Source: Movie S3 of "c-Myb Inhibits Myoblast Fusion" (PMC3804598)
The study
The authors ask whether the transcription factor c-Myb plays a role in satellite cells, the muscle stem and progenitor cells. They culture single muscle fibers from the EDL muscle of four-week-old BALB/c mice on Matrigel, with their satellite cells attached, and infect the cultures with retroviruses that change c-Myb levels.

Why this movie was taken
It is the control for a companion movie of cultures infected with a c-Myb-expressing virus. Here the virus is empty and makes only eGFP. Single panel, phase contrast (grey) merged with eGFP fluorescence (green); green marks infected cells, and uninfected cells are seen only in phase contrast. The field was chosen to contain a myofiber with many infected cells around it. 10x objective, enriched growth medium, 37°C. Images were taken every 3 min, stated as for 3 days from day four of culture; the file has 866 frames. No clock or scale bar.

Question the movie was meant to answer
How do control-infected cells behave over time, in movement, division and any joining with other cells, as a baseline for c-Myb-expressing cells?

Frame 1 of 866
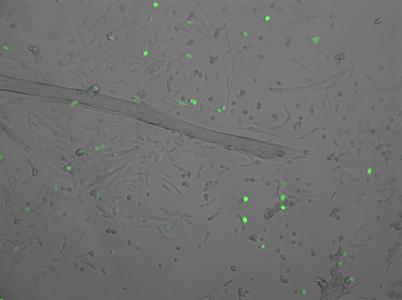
The large tapering cylinder is a single adult myofiber, a multinucleate, post-mitotic muscle cell that serves as the source of this culture. In muscle, satellite cells lie quiescent between the fiber membrane and its basal lamina. Isolation and growth medium are known to activate them: they leave the fiber, proliferate as myoblasts, then exit the cell cycle and fuse into myotubes.

By now, around day four, that first phase is well advanced. Many mononucleate cells have spread over the Matrigel, and the spindle-shaped ones, probably myoblasts, are dense beside the fiber, some aligned in parallel. A few long, thin profiles could be stretched cells or early myotubes; one frame cannot tell. Rounded cells may be dividing, loosely attached or dying, and some spindle cells could be fibroblasts.

Only a minority carry visible eGFP. Simple retroviruses generally integrate only in dividing cells, so these probably descend from cells cycling at infection. The brightest are compact and round, where eGFP is concentrated in a thick cell body, while flatter cells look dimmer; expression may differ too. A few labelled cells lie along the fiber's edge, but the fiber itself is not detectably labelled. Because the empty virus leaves c-Myb unaltered, the movie can show baseline migration, division and fusion, with fusion expected to spread eGFP through a shared cytoplasm.

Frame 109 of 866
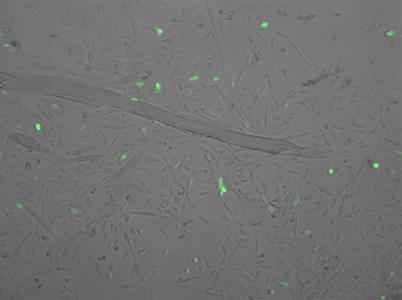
The progenitors have switched from a largely rounded state to a spread, crawling one. Most of this happens early: the rounded cells and the clump at the lower right flatten and disperse into spindle-shaped cells, probably by forming integrin adhesions to Matrigel and polarising their actin. This corrects my earlier emphasis: many rounded cells were viable and poorly attached, perhaps after handling for infection, rather than dividing or dying. One bright eGFP cell beyond the fiber tip stays round and almost stationary, so it may be arrested or dead.

Migration then dominates. Labelled cells repeatedly change shape and neighbours, including along the fiber. Two bright round cells below it spread, and a cluster of several eGFP-positive bodies later occupies that area; division is plausible, but converging neighbours could explain it too.

Thick, tapered profiles now lie below the fiber's left half, probably early myotubes, although none shows clear eGFP and fusion itself was not resolved. The myofiber remains intact and without detectable eGFP throughout its cytoplasm, giving no sign of fusion with labelled cells.

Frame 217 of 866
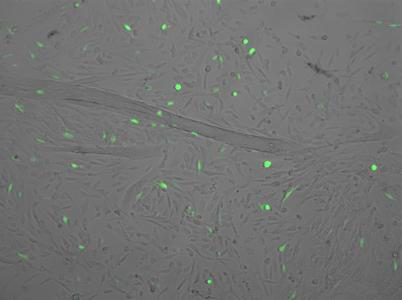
The labelled progenitors are still migrating and probably dividing, with no sign that they have joined a common cytoplasm. The clearly eGFP-positive cells roughly double, from about 10 to about 20. Bright cells round up and tight pairs appear above the fiber and on its edge, then separate, which fits mitosis with daughters inheriting the provirus, although immigration, rising expression and chance meetings also contribute. The cluster below the fiber breaks up into separate cells, so that contact was transient rather than fusion.

Several labelled cells lie along or across the myofiber as compact bodies and its cytoplasm remains unlabelled, so they are probably crawling on its surface. Inside the fiber's tip, small clear vesicles come into view, perhaps the start of vacuolation.

Unlabelled spindle cells become more crowded and parallel, especially beyond the fiber tip, where a long thin strand now runs outward from it, probably a myotube or a chain of stretched cells. The thick profile below the fiber straightens and shifts; it may be a myotube or a small fiber and shows no clear eGFP. The round cell beyond the tip still does not move but keeps its eGFP, so it is more likely arrested or poorly attached than lysed.

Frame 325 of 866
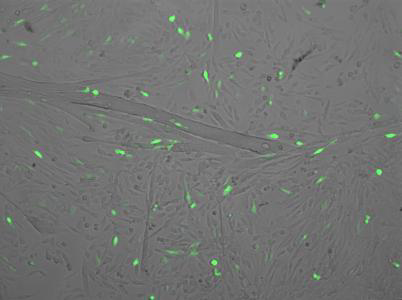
The labelled progenitors keep increasing, while long, mostly unlabelled profiles, probably nascent myotubes, are being remodelled rather than newly built. The profile below the fiber lies obliquely at first, then swings to a steep course and lengthens, as a myotube pivoting about one attachment would. Another long profile stands at the upper edge, and further ones are faint. Extreme stretching of single cells is possible and no fusion event is resolved. The thick profile below the fiber slides toward the fiber's tip and seems longer, favouring a mobile myotube over a small adult fiber.

Clearly eGFP-positive cells roughly double again, from about 20 to about 40, by division, arrival or rising expression. A bright round cell below the tip gives way to two spread cells, and a tight pair nearby soon disappears as neighbours elongate, fitting mitotic rounding and re-spreading, although lineage is not proven. Labelled cells cluster on the thick profile and crawl along the fiber, but eGFP stays in compact bodies, indicating contact without detectable cytoplasmic sharing. The small clear vesicle in the fiber's tip persists and slowly enlarges. The round cell beyond the tip remains inert.

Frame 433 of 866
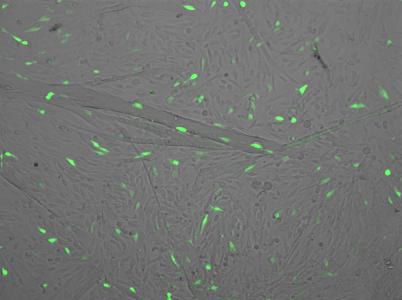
The eGFP-positive progenitors are still cycling, and an unlabelled strand now gains eGFP, the best sign of fusion so far. Just above the fiber tip, a labelled cell rounds up, a tight doublet is seen there, and two separate bodies follow; toward the lower left, rounded cells in contact likewise give way to a short file of separate, spread cells. Chance contact is less likely when rounding, pairing and separation occur in that order.

In the strand beyond the fiber tip, faint eGFP appears first at the fiber end, next to an elongated labelled cell, around frames 405-409. By about 421 it extends along the strand, strongest near the fiber and fading outward. Label entering from one end is what dilution of a myoblast's cytoplasm into a myotube would give, although a very flat labelled cell creeping along the strand could look similar and no membrane merger is resolved.

On the myofiber, one labelled cell rounds, trailing a long process, then re-spreads; several lie on it as discrete bodies, and the fiber shows no uptake of eGFP. Several other thin profiles shift, shorten or vanish, so some were probably weakly anchored myotubes or merely stretched cells.

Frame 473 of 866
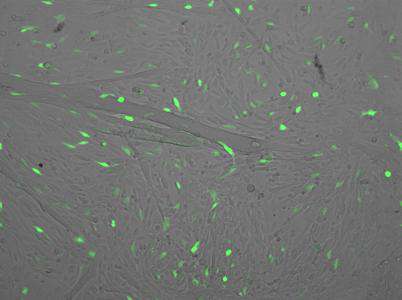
The labelled progenitors are still proliferating, and this interval gives a full mitotic sequence. Below the fiber, an elongated eGFP-positive cell shortens and rounds, becomes a tight doublet, then resolves into two elongated cells that move apart in line. Above the fiber tip, another rounded cell passes through a doublet to two bodies. Both daughters retain strong eGFP, as expected for an inherited provirus.

The strand beyond the fiber tip, meanwhile, loses its hold: it detaches at the fiber end, shortens away from it and disappears. Its faint eGFP seems to retract with it, favouring label within a myotube over flattened cells lying on top. The thick profile below the fiber also withdraws from the tip and now carries weak, diffuse eGFP, suggesting that a labelled myoblast has fused into it, although no fusion event is resolved. Such myotubes probably generate tension that exceeds their adhesion to Matrigel.

Labelled cells on the myofiber remain separate bodies, one now crawling off its edge near the tip.

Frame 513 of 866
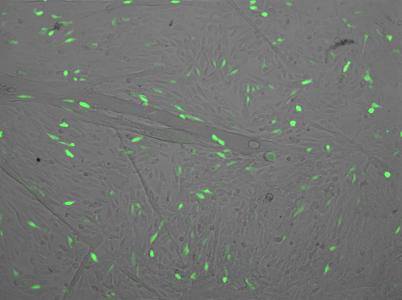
The myofiber's surface still serves as a substrate for dividing progenitors. The labelled cell I described as crawling off its edge near the tip instead withdraws its process, rounds up on the fiber, becomes a tight doublet and ends as two bodies in line along the fiber axis. That is the expected order for mitosis, with the daughters re-spreading along the fiber. Its cytoplasm still shows no detectable eGFP.

Below the fiber, the straight profile darkens and thickens in its upper half and persists, probably an unlabelled myotube consolidating between firm end attachments, although a bundled process is possible. Labelled cells meet it without clear eGFP spreading into it: the one at the upper end rounds, elongates and leaves. This supports transient contact more than fusion.

The thick profile keeps only weak eGFP, so there is no new evidence of fusion. Two different rounded structures now mark the fiber's end. Beside it sits a swollen, ring-like body with faint eGFP, where a labelled cell lay, probably a damaged or dying cell. Inside the tip itself, the clear, unlabelled vesicle has grown into a distinct vacuole, an early sign that the fiber's end may be degenerating.

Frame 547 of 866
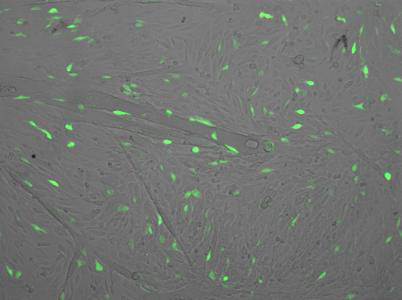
The unlabelled, probably multinucleate myotubes now diverge in fate. The one below the fiber holds between its attachments and becomes easier to see along its far half, with only slight lengthening, so growth by fusion is not shown. Two thin profiles, one above the fiber tip and one at the lower edge, instead recoil. The one above the tip collapses from straight to coiled between two successive images, then swells and rounds up; such speed fits tension breaking an anchorage. The lower one pulls back to a short stub with a round end. Both may be dying.

The two eGFP-positive bodies formed on the fiber near its tip move apart along its axis, strengthening the reading of mitosis. Other labelled cells crawl steadily tipward along the fiber and the profile beneath it, consistent with contact guidance. Below the fiber, a flat, dim cell abruptly becomes round and bright, probably entering mitosis, and a labelled pair touches, then separates without fusing.

The fiber remains unlabelled while the clear vacuole in its tip widens. The faintly labelled ring beside the tip persists, fitting a dying cell.

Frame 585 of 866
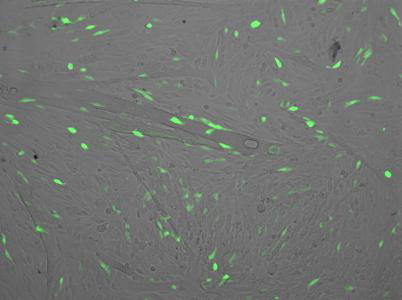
The progenitors are still dividing below the fiber, while unlabelled myotubes remodel under tension. The cell that had just rounded up below the fiber becomes two-lobed within a few images, then flattens and gives way to two dim bodies in file. Beside the straight profile, another labelled cell rounds up, is clearly two-lobed for several images and ends as a pair of small, dim bodies still touching. Both sequences are probably divisions, with eGFP dimming as the daughters flatten.

The straight profile thins and loses contrast in place, fitting flattening or weakening of a myotube, though focus could contribute. The bent profile at the lower left swings outward and straightens, as a contractile cable would if a side attachment yielded. eGFP-positive cells gather along both but remain compact, so fusion is still unsupported.

On the myofiber, one bright cell crawls steadily toward the tip while another, on the profile beneath, reverses and moves away. Contact guidance therefore sets an axis but not a direction. The fiber remains unlabelled, and the vacuole in its tip keeps its place. The ring-like body beside the tip loses eGFP, consistent with a dying cell leaking its cytoplasm.

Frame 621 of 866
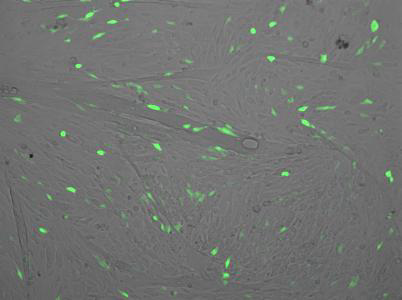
The progenitors are still dividing in a crowded culture. Above the fiber tip, a large eGFP-positive cell elongates, constricts into a doublet and resolves into two bright cells that move apart, a strong mitotic sequence. At the straight profile below the fiber, another labelled cell rounds up, then gives way to what may be a spread pair.

Rounding does not always end in division: the bright cell on the myofiber rounds, puts out a short process and re-elongates as one cell, away from the tip. The cell on the profile beneath now creeps tipward, so direction along this shared axis is reversible. That profile loses contrast near the tip, probably from flattening or retraction, while the lower-left one swings farther outward, fitting continued tension or weak anchorage.

The labelled ring beside the tip fades away, consistent with cell death, while the unlabelled vacuole inside the tip enlarges. The long-inert round cell beyond the tip gains a second lobe between two successive images. Its total eGFP rises at the same moment, which favours a newly arrived neighbour over division, although the round body is near saturation, so division or blebbing remains possible. The fiber remains unlabelled, with no clear fusion.

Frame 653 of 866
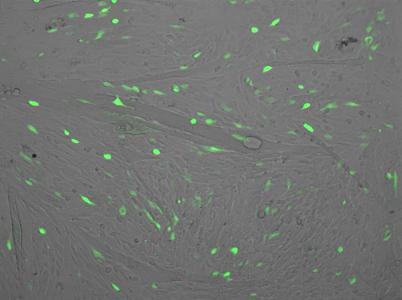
The eGFP-positive progenitors pass through a burst of division. At the upper edge of the myofiber, a long, dim cell rounds and brightens, becomes a tight doublet, then gives way to spread, dimmer cells in a file along the fiber. Rounding concentrates eGFP in a thicker body and re-spreading thins it, so brightness here mainly reports cell shape. Left of the fiber, another cell becomes two bodies aligned with their neighbours.

The two-lobed group beyond the tip first draws back into one compact body. Then, between two images, it gives way to a smaller round body and a flat one, with total eGFP only about a third as strong. A late division followed by spreading is possible, but so is loss of the old round cell, leaving neighbours behind; its fate stays open.

The bright cell on the fiber rounds briefly, then crawls away from the tip as a single cell with a broad front and trailing process, probably a lamellipodium pulling against the fiber's surface.

Below the fiber, a broad, streaked body gains weak, diffuse eGFP. It may be a flattening labelled cell or a myotube diluting eGFP after fusion, but no fusion event is resolved. The fiber itself remains unlabelled, and its tip vacuole is now nearly as wide as the fiber.

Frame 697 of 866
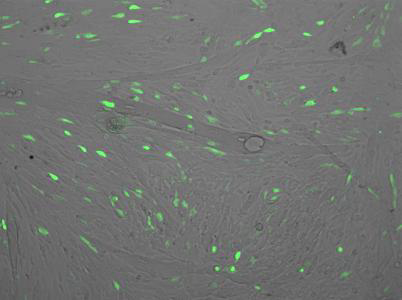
The labelled progenitors are still dividing, and the fiber again supports some of these divisions. About midway along it, a rounded eGFP-positive cell becomes a tight doublet, then two bodies that move apart. Below the fiber, another round cell splits and its daughters crawl off in line, and a similar sequence occurs at upper right.

Contact still does not mean fusion. Above the fiber, two bright cells converge and look almost like one body, then resolve into two elongated cells end to end. This is a reminder that a doublet counts as mitosis only when it comes from a single cell.

The broad, weakly eGFP-positive body below the fiber draws in to a compact, granular ball with a tail toward the tip. That argues against a flattening cell, as I suggested earlier; a myotube losing its anchorage and recoiling, perhaps dying, fits better.

The bright cell on the fiber crawls tipward, then reverses. The fiber stays unlabelled, but the vacuole in its tip swells markedly and a second, small vesicle joins it, so the fiber's end is probably degenerating.

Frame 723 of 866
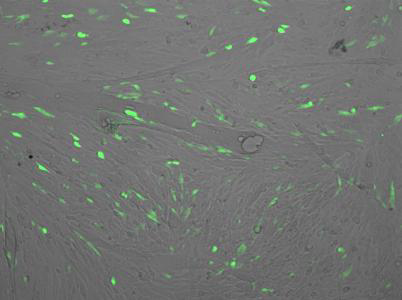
The labelled progenitors spend this interval mostly crawling and making contacts, and two new close pairs arise by convergence rather than division. Left of the fiber, two separate cells approach along their shared axis, meet end to end and stay distinct. Above the fiber, a cell likewise moves in beside a neighbour. Neither pair shows merging of the cell bodies, so contact still comes without detectable fusion.

The bright cell on the fiber has a long, dimmer extension on its tipward side that later looks shorter. This may be its own process protruding and contracting, or a slender labelled neighbour sliding against it. Above the tip, an elongated cell rounds up by the end, possibly entering mitosis.

The granular ball loses most of its surrounding eGFP and becomes ragged, supporting death of a recoiled myotube, although a faint labelled streak persists toward the tip. The clear vacuole in the fiber's tip, a different structure from the labelled ring that faded beside it, becomes indented and lobed, as if it were coming under pressure or joining smaller vesicles. The fiber remains unlabelled.

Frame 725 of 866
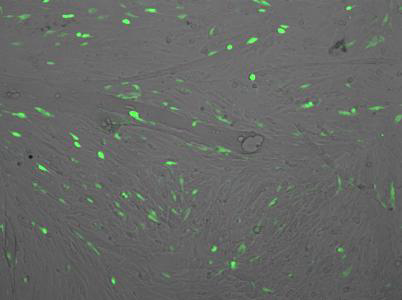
Over this very short interval the culture stays in the same motile, proliferative state, and only a few labelled cells change measurably. The bright cell on the myofiber shifts its body slightly tipward and becomes shorter and thicker, while the slender, dimmer profile ahead of it stays put. Contraction toward an anchored front would look like this, but the step in brightness between the two fits two touching cells equally well, and one small shift is not sustained travel.

At the upper left, one broad eGFP-positive profile resolves into a round body and an elongated one, either daughters separating or overlapping cells parting; no preceding rounding is seen here to choose between them. Below the fiber, a two-lobed profile becomes one slim spindle. This change is too brief to call fusion; a shape change or shifting overlap is likelier. Above the fiber, a small bright cell becomes more compact and round, possibly before division.

The fiber remains unlabelled.

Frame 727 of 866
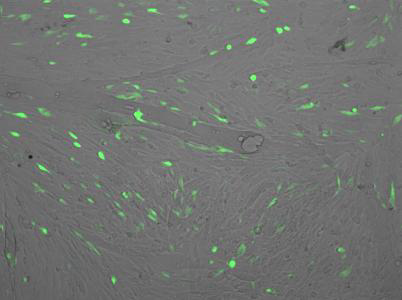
The progenitors keep crawling and rounding, and no new fusion is resolved. The bright cell on the myofiber moves its body a little further tipward and puts out a short side projection, while the slender, dimmer profile touching it does not follow. Continued advance shows the cell is still motile, but its contact with that profile may be with a neighbour rather than its own anchored front, and this cell has reversed before.

Above the fiber tip, two touching eGFP-positive bodies part into two compact, round ones. Daughters separating after cytokinesis would look like this, but they are already distinct when the interval begins and cannot be traced to one parent. Below the fiber, a compact cell becomes rounder and brighter, possibly entering mitosis.

The round and elongated bodies at the upper left come back together as one profile, so overlapping motile cells now seem likelier than separating daughters. Beside the tip, the dim labelled streak and its brighter neighbour look more continuous, but their unequal eGFP fits end-to-end contact better than a shared cytoplasm. The fiber remains unlabelled.

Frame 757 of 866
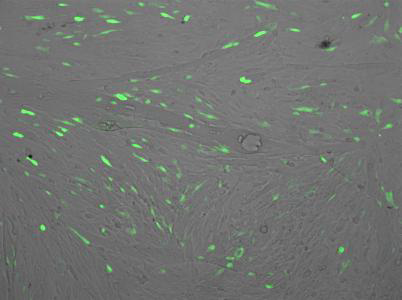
Control progenitors are still dividing and migrating, and two cells run through convincing mitotic sequences. Above the fiber tip, a round eGFP-positive cell becomes a doublet and then lengthens into two lobes still in contact. Below the fiber, another rounds and brightens, briefly looks two-lobed, then gives way to slim, dimmer cells lying in file, as expected if the daughters re-adhere and flatten along their neighbours. A third, at the far left, rounds and then lengthens, perhaps another division.

On the myofiber, the bright cell reverses again and crosses toward the upper edge, while the thin profile that touched it separates and creeps tipward. The two therefore were neighbouring cells, and no process anchored the bright cell's front.

Left of the fiber, two pairs converge into a staggered group of four distinct bodies, which suggests alignment without fusion. The granular remnant persists, the lobed vacuole still fills the fiber's tip, and the fiber remains unlabelled.

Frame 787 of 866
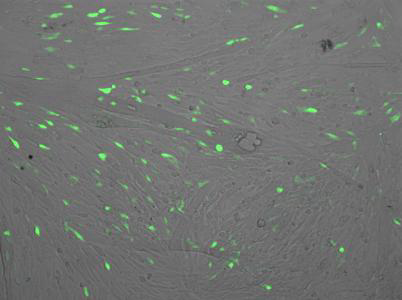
The control progenitors complete one division and probably make another, with still no sign of fusion. Above the fiber tip, the two-lobed eGFP-positive cell from the last note becomes two separate round bodies. They first stay side by side, then move several cell widths apart, both strongly labelled, so cytokinesis had finished and each daughter crawls independently while still compact. Nearer the fiber, an elongated cell rounds and brightens, then gives way to two bodies in line, probably another division. Beside the vacuole in the fiber's tip, another cell is round by the end, possibly entering mitosis.

On the myofiber, the bright cell turns across the fiber's axis and puts out a new side process, so contact guidance biases its polarity without fixing it. The vacuole becomes deeply lobed, as though its membrane were folding or dividing into compartments.

Left of the fiber, the staggered group of four slides apart as discrete cells, confirming contact without fusion. Two rounded cells below the fiber regain a front or spindle shape as single cells, so rounding is often just reversible detachment. The fiber remains unlabelled.

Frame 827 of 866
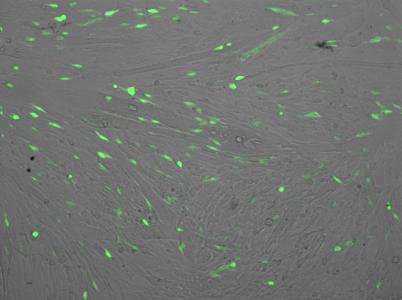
Fusion gets renewed support in this control culture. Above the fiber tip, where only a faint, thin, unlabelled profile lay, a long strap acquires weak, nearly even eGFP over several successive images, around frames 787-797, then brightens and extends toward the fiber. Over almost the same images a bright cell nearer the upper edge becomes broad and dims by nearly half, so it could be the donor, although spreading alone would also dim it and no bridge is seen. Dilution of one labelled myoblast's eGFP through an unlabelled myotube would look like this; a very stretched single cell remains possible. A streak with a bright end also forms below the fiber, either a labelled myotube or a spread cell.

Most contacts remain transient. The two daughters above the tip come back together but stay distinct. On the myofiber, the bright cell creeps tipward and rounds, trailing a thin process. At the lower left, another labelled cell rounds and stays single, so division is unproven.

The large vacuole in the fiber's tip collapses. Around frames 815-821 a narrow clear tail extends from it, then the main chamber flattens to a faint remnant while a small vesicle beside it stays round, as if its fluid had drained. The fiber remains unlabelled.

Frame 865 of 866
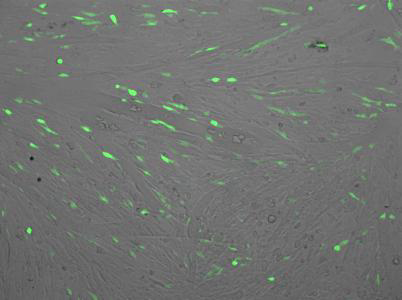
The control culture ends with myoblasts still motile and cycling, while fusion remains limited and probable rather than directly seen. The weakly eGFP-positive strap above the fiber tip persists, becoming longer and thinner with fairly even label, which fits a myotube under tension, although a stretched cell is still possible. Beyond the fiber, broad labelled profiles give way to long, faint ones, either elongating myoblasts or further labelled myotubes.

Other contacts come apart. The two daughters above the tip press into what looks like one body, then separate end to end with strong eGFP, so that was adhesion without fusion. Below the fiber, the bright end leaves its faint streak, favouring two cells over the labelled myotube I had considered.

On the myofiber, the bright cell barely advances, and the fiber remains unlabelled to the end. Toward the upper left, a spindle cell has just rounded up, but the movie ends before division can be tested. In the fiber's tip, the collapsed vacuole stays a faint, flattened remnant while the small vesicle beside it becomes larger and lobed, so the main chamber does not refill but vacuolation of the fiber's end continues.

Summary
Activated satellite-cell progeny spread, migrate and multiply around a myofiber, and a minority carry the control provirus and express eGFP. Times are file frames. During frames 1-109 many rounded cells flatten into crawling spindles, probably by adhering to Matrigel. Clearly labelled cells rise about six-fold between 109 and 473 (roughly 10 to 60), then level off in a crowded, near-continuous layer with sweeping, curved order by 621-727. Labelled cells crawl in both directions along the fiber and neighbouring cells, repeatedly making and breaking contacts. They divide throughout, most convincingly in the intervals ending at 473, 513, 585, 621, 653, 697 and 757; daughters keep eGFP and separate. Long profiles, probably myotubes, are present by about 109; several recoil, some between two successive images, around 443-525. Weak eGFP entering a strand at 405-421 and a strap at 787-797 suggests fusion. The fiber never shows detectable eGFP throughout its cytoplasm, but a clear vacuole grows inside its tip, swells to the fiber's width by about 650-700 and collapses around 815-833.

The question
Partly. Movement is answered clearly: control cells stay motile, reverse direction and change neighbours from about frame 109 to 865. Division is also clear: rounding, a doublet and separation follow in order in many cells, although some rounded cells simply re-spread. Rounding to doublet takes only three or four distinct images, and labelled cells double within about 54. In another fiber culture, satellite cells cycled in about 8-10 hours on average and at fastest 4.8 hours (PMC3157006). Ten minutes per image, or three days over 433 images, therefore fits division better than three, though rising expression also adds to the count. Joining is less certain. Most contacts end without detectable sharing of eGFP, as when two daughters press together and part by 865. In the strand, label enters from one end; in the strap, it rises as a nearby cell dims. No membrane merger is seen, and unlabelled fusion is invisible to eGFP. The baseline is motile, proliferating cells with limited, probable fusion; by itself it says nothing about c-Myb's effect.

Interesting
First, the myofiber's tip vacuolates. Small vesicles seen by about 200 become one large, unlabelled vacuole that lobes, draws out a tail and collapses. A separate, faintly labelled ring beside the tip at 473-621 was probably a dying cell. Vesicles also crowd the fiber's end in the c-Myb companion movie and appear at the tip in the uninfected-fiber movie, so this is probably degeneration of isolated fibers rather than an effect of c-Myb. Membrane-integrity dye and fluid-phase tracers would show whether the vacuole opens to the medium.

Second, unlabelled cells build curved, parallel domains by 621-727. Crowding and contact guidance may generate this order and influence where myotubes form. The pattern is clear, its effect on fusion speculative. Mapping orientation against later myosin-positive, multinucleate cells, at different densities or on micropatterns, would test it.

Third, long profiles detach and recoil abruptly near 443-449, 515-517 and 521-525, suggesting that early myotubes generate tension exceeding their anchorage. The recoil is clear, myotube identity less so. Nuclear and myosin labelling, laser cutting, blebbistatin and stronger adhesive substrates would test this.

